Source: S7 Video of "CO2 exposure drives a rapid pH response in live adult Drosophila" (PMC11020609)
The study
The authors image a genetically encoded pH sensor through the belly cuticle of living, intact adult female flies and give a one-minute pulse of 100% CO2. They compare control flies with flies lacking the Imaginal disc growth factors (Idgfs).

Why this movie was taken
It is one of the control recordings (y w;; tpHusion). The sensor is expressed ubiquitously from a tubulin promoter and tethered to the cell membrane. Green is SEpHluorin, brighter at higher pH; magenta is FusionRed, relatively insensitive to pH. The two channels are merged in a single panel. The yellow line outlines main-body follicle cells of a mid-stage egg chamber, where the average intensity of each channel was measured. The fly is glued belly-down and slightly flattened under a piece of coverslip. CO2 is turned on at 1 min and off at 2 min. One frame every 15 s, clock printed, 0 to 10 min; confocal microscope. Scale bar 50 µm.

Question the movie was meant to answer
Does the green signal relative to magenta in the outlined follicle cells change during the recording, and if so when and by how much?

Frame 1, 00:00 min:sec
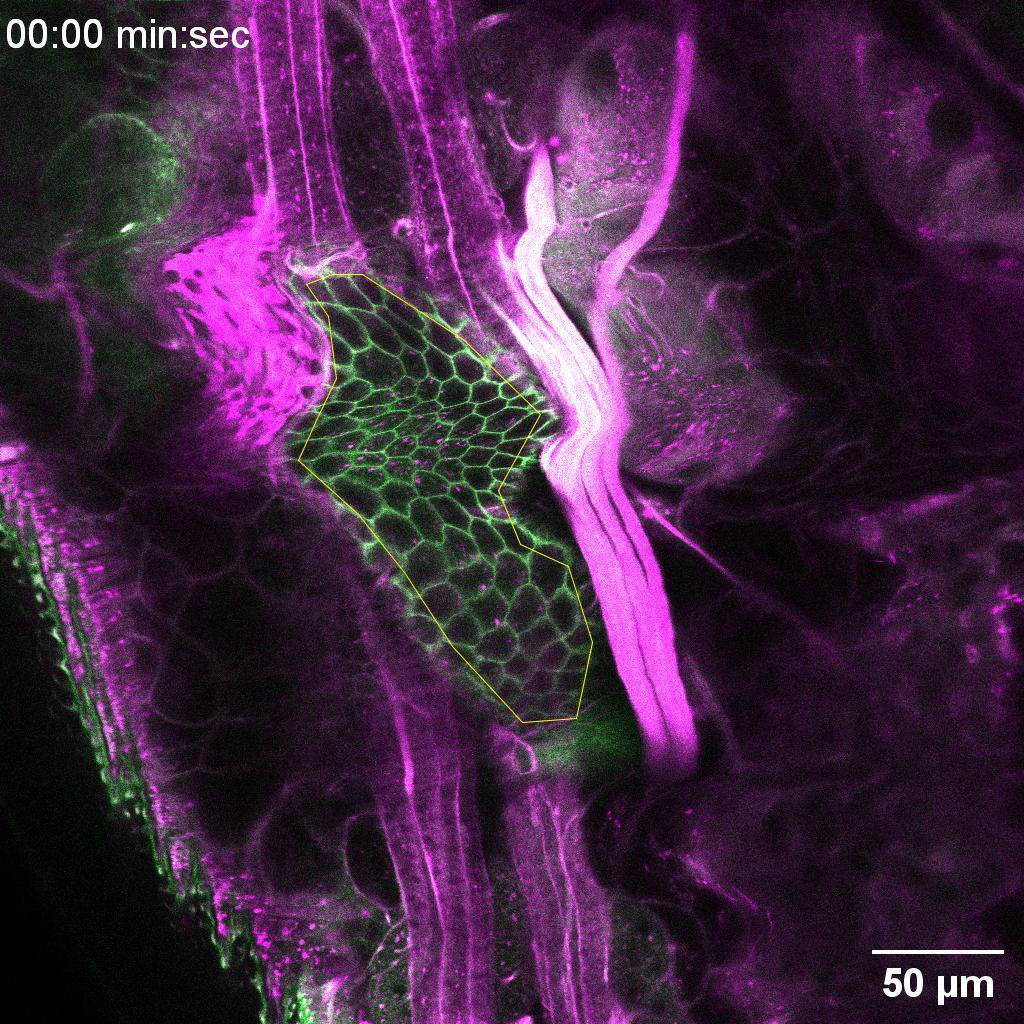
The follicular epithelium is at rest before the CO2 pulse, its cytoplasm alkaline enough for SEpHluorin to shine strongly against FusionRed. These somatic cells form a continuous sheet around the germline of the egg chamber. Because the sensor is membrane-tethered, it draws each cell as a bright polygon around a dark interior and reports pH just beneath the membrane. The scattered intracellular puncta where FusionRed dominates are probably acidic endosomes or lysosomes, which quench SEpHluorin but spare FusionRed.

The longitudinally striped bands above and below the chamber match the adult ventral abdominal muscles, groups of 5–8 fibres along the midline (PMC5702315), and the fine branching processes are probably tracheae. A brighter fibrous band beside the chamber, probably muscle or possibly nerve, is nearly balanced along its upper stretch and FusionRed-dominated below. Tissue differences in expression, depth, sensor maturation or autofluorescence prevent reading such contrasts as pH. The useful comparison is each tissue with itself over time.

Insects take in gas through spiracles and tracheae, and CO2 crosses membranes readily. Inside cells it hydrates, aided by carbonic anhydrase, to bicarbonate and a proton. Buffers, acid–base transporters and ventilation normally hold pH steady. The pulse at 1 min tests how far a CO2 load overwhelms that control, and its end at 2 min tests how quickly the cells recover. This single frame gives the baseline ratio but cannot yet show that it is stable.

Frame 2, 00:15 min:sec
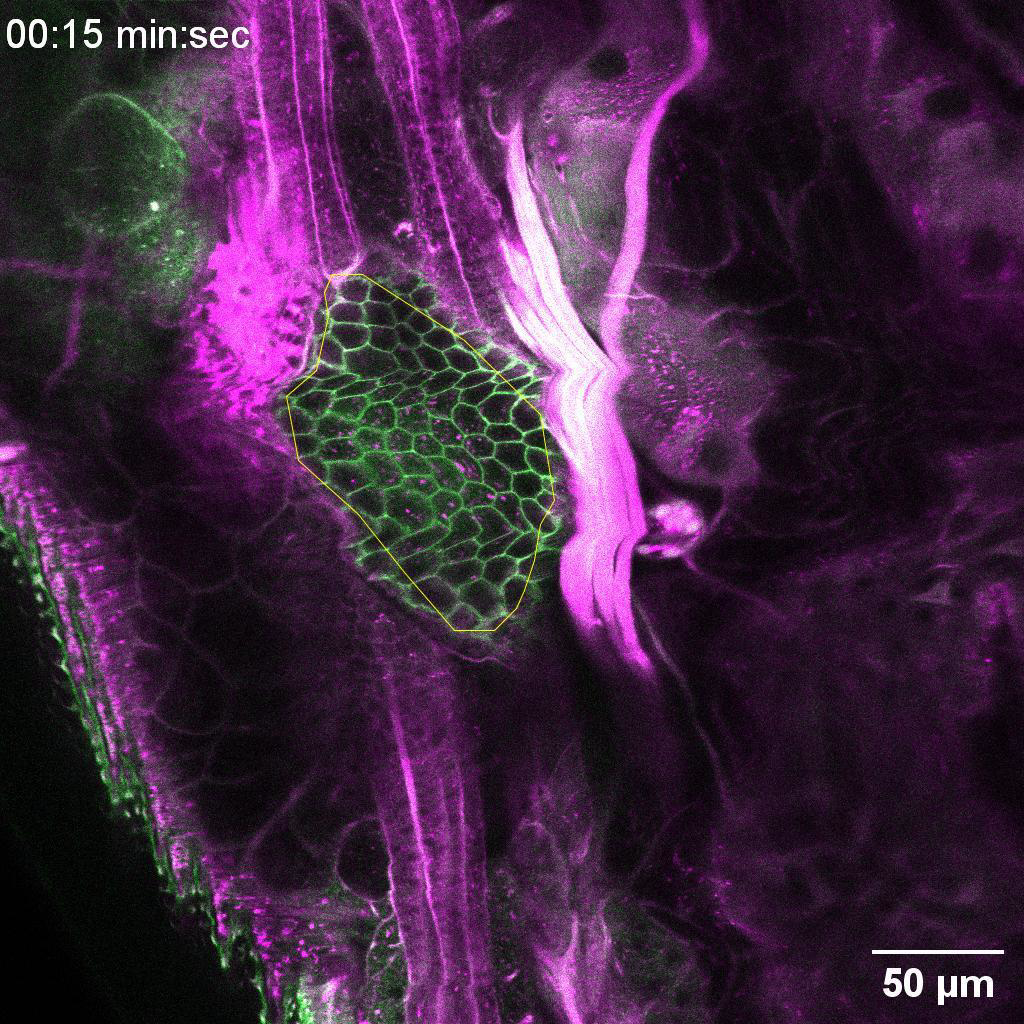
The follicle cells hold their resting pH while the living abdomen moves around them. SEpHluorin still dominates over FusionRed along their membranes, with no clear shift in balance by eye, as expected before CO2 arrives at 1 min.

The exposed patch of epithelium has become shorter and more compact, and the neighbouring fibrous band is bent differently, its far end no longer in view. Follicle cells cannot grow or rearrange that much in 15 s, so muscle contraction has probably shifted and tilted the egg chamber, bringing a different part of its curved sheet into the focal plane. Ovarian sheath, body-wall or gut muscle could each be responsible; in other preparations, the ovarian sheaths contract rhythmically. The wavy band could itself be shortening or merely buckling passively.

The haze and additional FusionRed-rich puncta within central cells fit a shallower, more tangential cut through them, rather than a rise in pH or new acidic compartments.

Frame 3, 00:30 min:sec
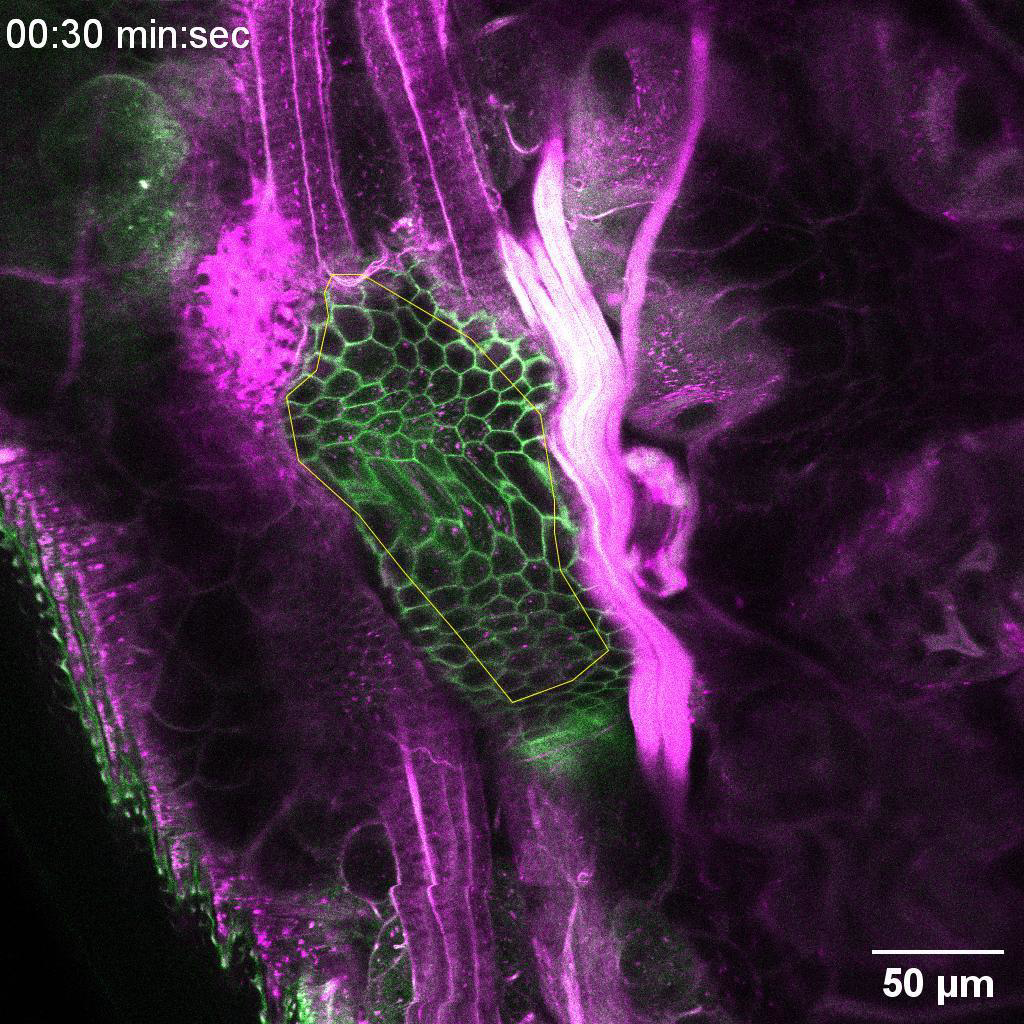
The abdominal contents have shifted back, while the follicle cells still hold their resting pH. The exposed epithelium is long again and the fibrous band beside it reaches farther along the chamber. Reversal within 15 s supports muscle-driven displacement over any growth or rearrangement of follicle cells. The band may be relaxing or simply being pulled straighter; the frames cannot separate these. Beside it, a compact profile has opened into a curved loop, probably a tubular organ or duct carried through the focal plane by the same movement.

Mid-chamber cells look drawn out and streaked, but chamber motion during the line-by-line scan could stretch them this way, so this is not evidence of cell-shape change.

SEpHluorin still dominates along the follicle-cell membranes. It is weaker toward the far end of the outlined patch, probably because the curved sheet leaves focus there. With CO2 still off, the resting balance looks steady by eye despite the movement.

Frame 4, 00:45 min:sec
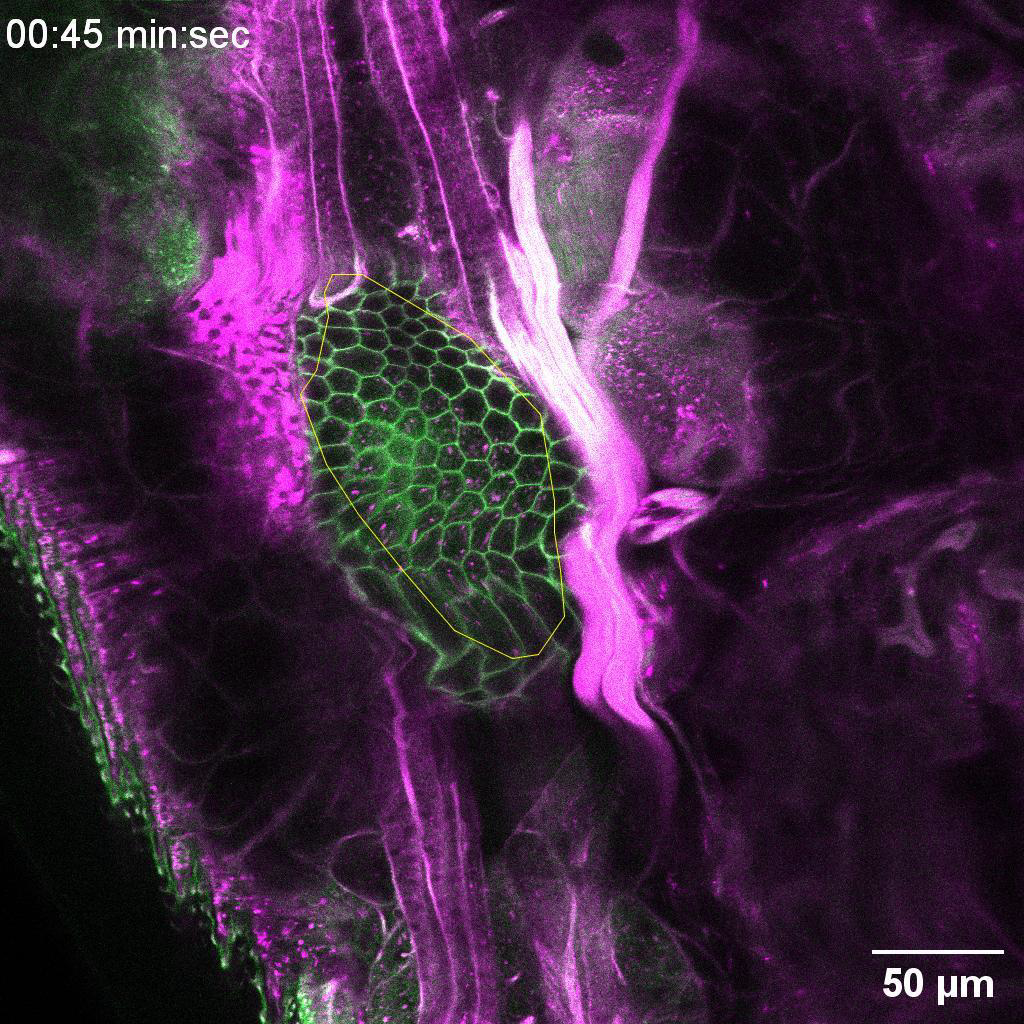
The follicle cells keep their resting pH as the abdominal contents move again. SEpHluorin still dominates over FusionRed along their membranes, with no clear shift by eye. The chamber again presents a shorter, more compact patch of epithelium, resembling 00:15, which fits recurrent muscle contraction; 15 s sampling cannot show whether it is rhythmic.

The fibrous band beside the chamber has gone from a long, gentle curve to sharper waves. A muscle pulling along its length would tend to straighten, so this one is probably slack and buckled by movement of its neighbours, though local contraction remains possible.

Mid-chamber cells that looked streaked are regular polygons again, while drawn-out cells now lie near the far end. This supports motion during the scan over true cell stretching, although oblique cuts through the curved sheet may contribute. The hazier central cells probably reflect a tangential cut through their membranes, not local alkalinisation. CO2 is still off, so this remains baseline.

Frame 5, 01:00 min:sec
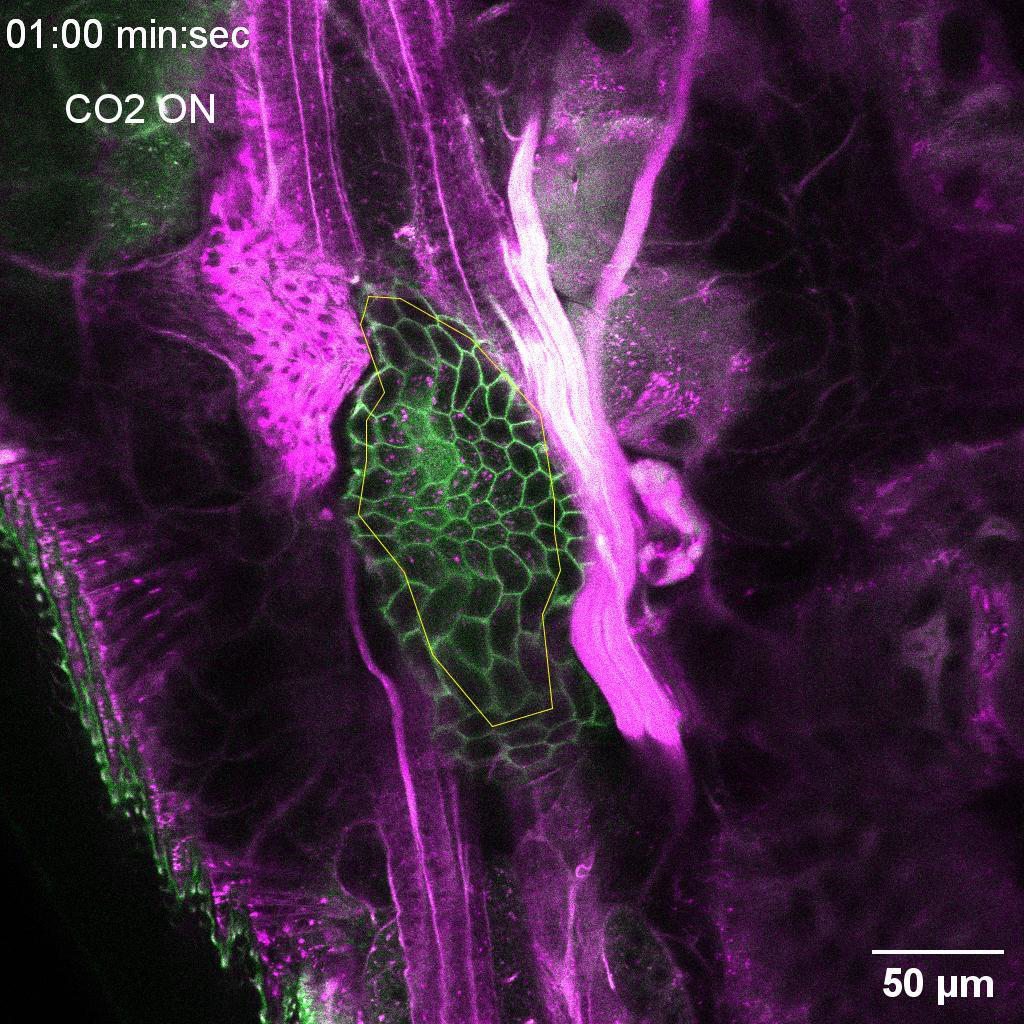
The follicle cells enter the CO2 pulse with their resting pH intact: as the gas is switched on, SEpHluorin relative to FusionRed along the sheet is as high as in the preceding frames. The body wall already differs. The striped bands below the chamber, probably ventral abdominal muscle, lose about a quarter of their SEpHluorin relative to FusionRed, and tissue along the body-wall edge dips slightly. CO2 probably reaches these muscles first, or arrives during this scan; follicle cells would then lie farther from the gas, or simply respond a little later.

The abdominal organs have moved once more. The patch is longer and narrower, the neighbouring band straighter, and the curved loop beside it open again, much as at 00:30. Similar movement preceded the gas, so this shift need not be credited to CO2. A FusionRed-rich, perforated tissue now lies closer to the chamber's upper flank, which is indented there, probably by pressure from its neighbours.

Cells near both ends look larger or drawn out, and the lower ones are dimmer in both signals, so tilt and scan-time motion explain this better than growth or local acidification. CO2-driven acidification should instead lower SEpHluorin relative to FusionRed across the whole sheet.

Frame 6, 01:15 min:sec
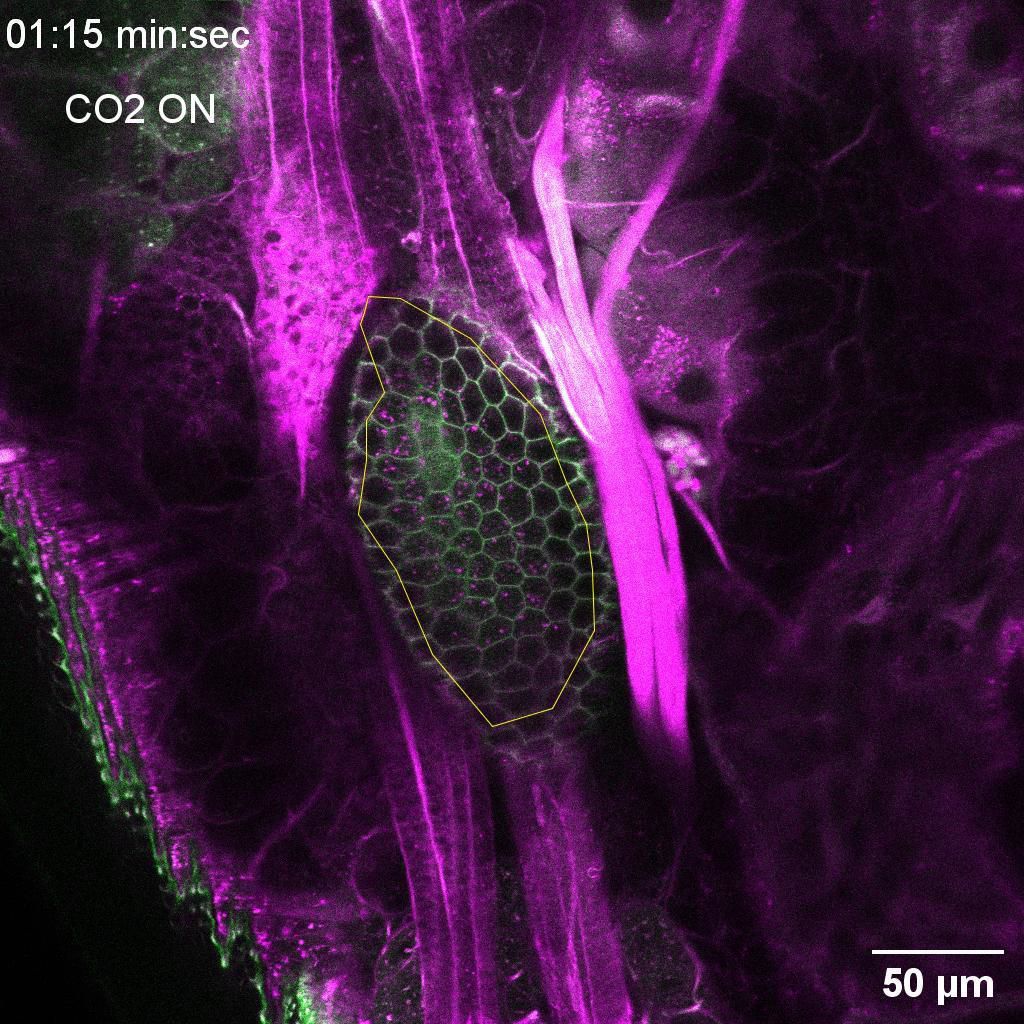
The follicle cells have begun to acidify within 15 s of CO2 onset. SEpHluorin along the sheet falls by about a third while FusionRed barely changes, so the cell outlines turn from strongly SEpHluorin-dominated to nearly balanced, especially toward the ends and flanks. Focus or tilt alone should dim both signals together, so the altered balance points to protons accumulating beneath the membrane. CO2 probably arrived through the tracheae and hydrated faster than buffers and acid extrusion could compensate.

The neighbouring fibrous band, the striped body-wall muscle and tissue along the body-wall edge lose SEpHluorin too, so acidification extends well beyond the ovary. The brightest specks of the body-wall edge fade least; they are probably autofluorescent cuticle, which has no sensor to respond.

The follicle cells now form regular polygons without streaking, and the band is straighter. The chamber was probably stiller during this scan. CO2 immobilises flies, but ovarian muscle layers have their own myogenic rhythm in isolated tracts (PMC1526757), so quieting them would need more than silenced nerves, and one frame cannot establish it here.

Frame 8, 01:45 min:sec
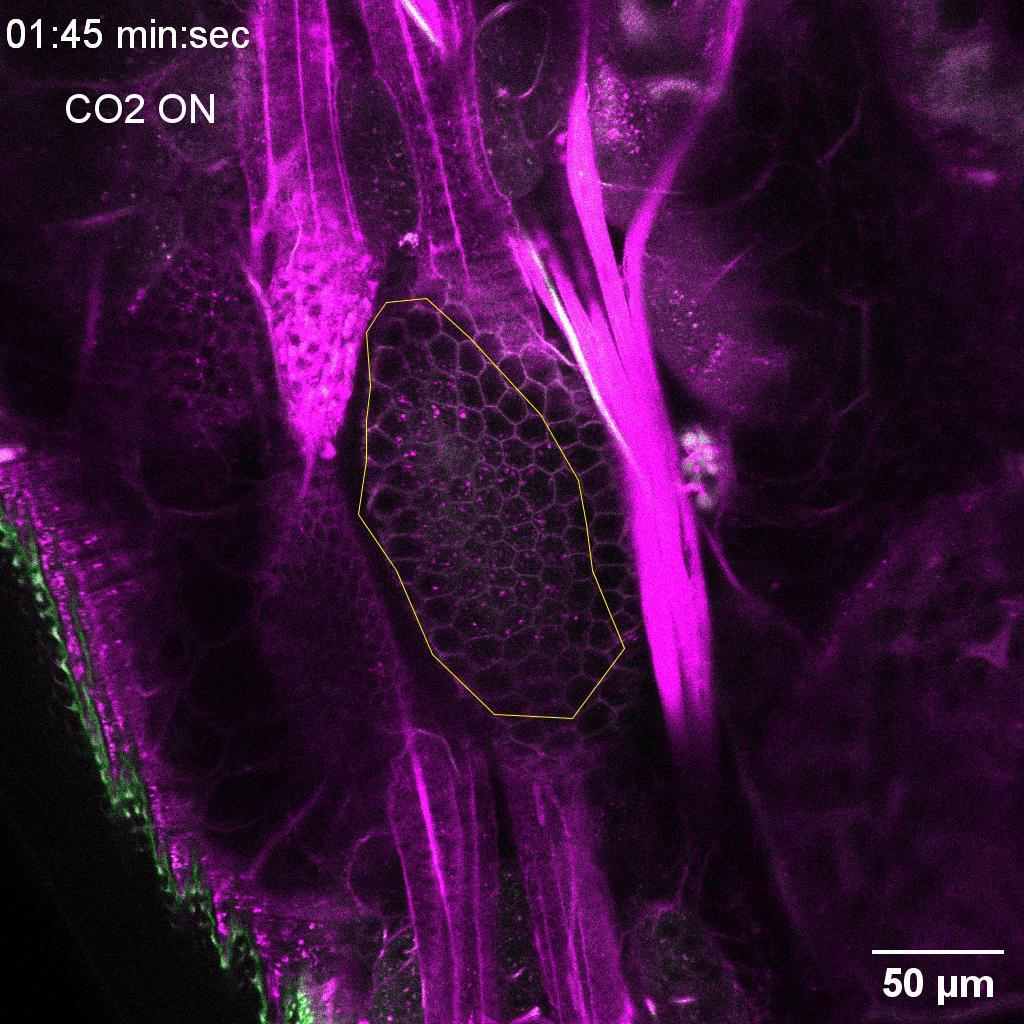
The follicle cells keep acidifying while CO2 flows: their outlines pass from still SEpHluorin-rich at 01:15 to faint and FusionRed-dominated now, with SEpHluorin at about a quarter of its resting level. The decline spans the sheet, including the hazy central cells, and is slowing but shows no recovery yet. CO2 hydration is therefore probably still delivering protons about as fast as, or faster than, buffering and acid extrusion remove them. SEpHluorin responds nonlinearly near its pKa and is now dim, so the merged image cannot give the pH drop. FusionRed-rich puncta persist, as expected if these compartments were already acidic.

The fibrous band, the striped muscles, the tissues at the upper flank and the body wall also lose SEpHluorin, strengthening the case for a body-wide acid load. FusionRed persists in all of them, and the brightest cuticle edge, probably autofluorescent, stays visible, so detection has not failed. One thin bright line along the band also resists the change, perhaps an autofluorescent trachea.

The chamber now drifts only slightly and its cells stay regular, unlike the large baseline swings. This supports CO2 quieting muscle, although the perforated tissue still changes shape, so movement has not stopped entirely.

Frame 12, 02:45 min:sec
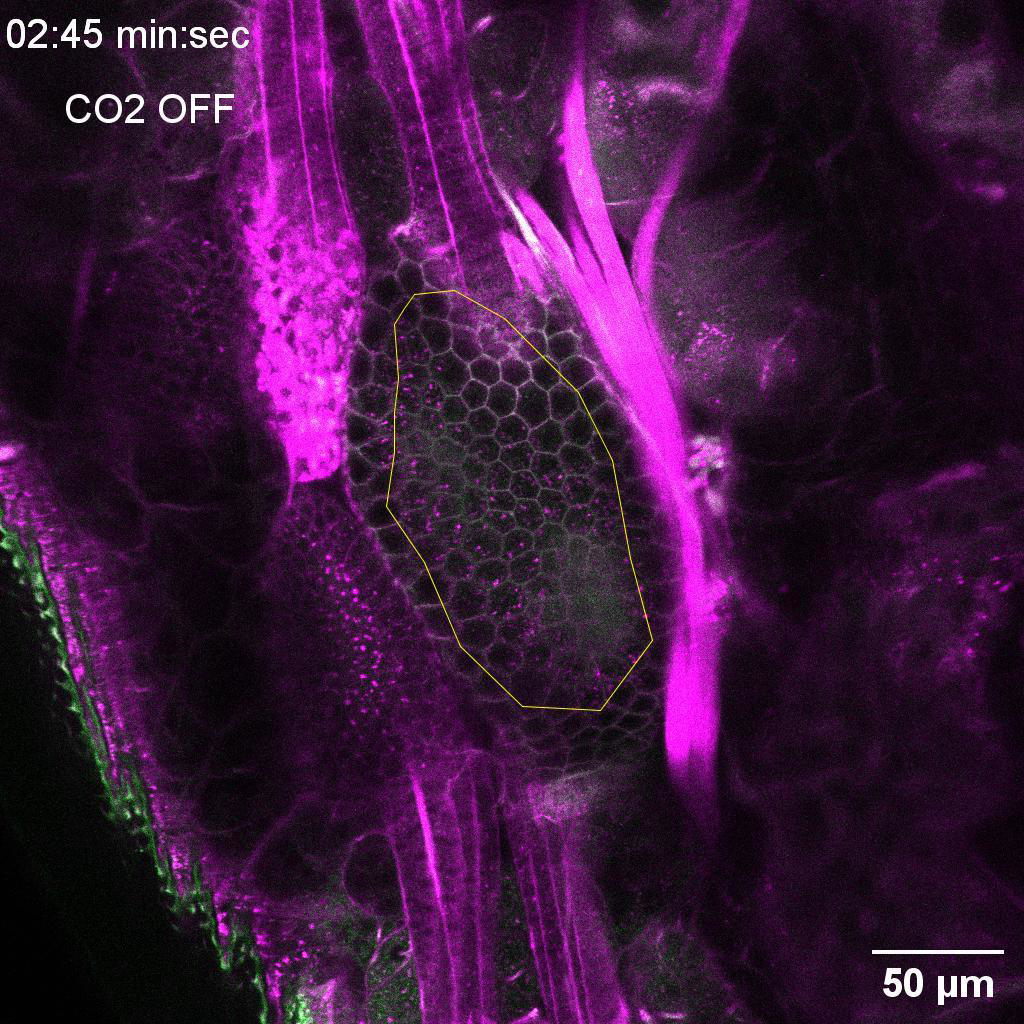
The follicle cells have passed their most acidic phase and begun to recover, but remain well short of their resting pH. Their outlines are at their faintest at 02:00, when the gas goes off, with SEpHluorin relative to FusionRed less than a third of baseline. It rises slightly by 02:15 and steadily after that, to about half of baseline by 02:45. As CO2 escapes, bicarbonate and protons probably recombine into CO2 that diffuses out, with acid extrusion possibly helping. The turn within 15 s shows that the gas clears quickly from the tissue around these cells.

Recovery looks patchy, but the central and far-end haze is probably a tangential cut through the curved sheet, so it need not mean those cells recover faster. The fibrous band starts more slowly: it stays FusionRed-dominated, with only a small regain of SEpHluorin, clearest in its upper strands.

Modest displacement returns by 02:30: the chamber shifts, the band bends, and the perforated tissue extends along the flank by up to about 9 µm between frames, still less than before the gas. Muscle tone may be returning as CO2 leaves, though passive relaxation could contribute.

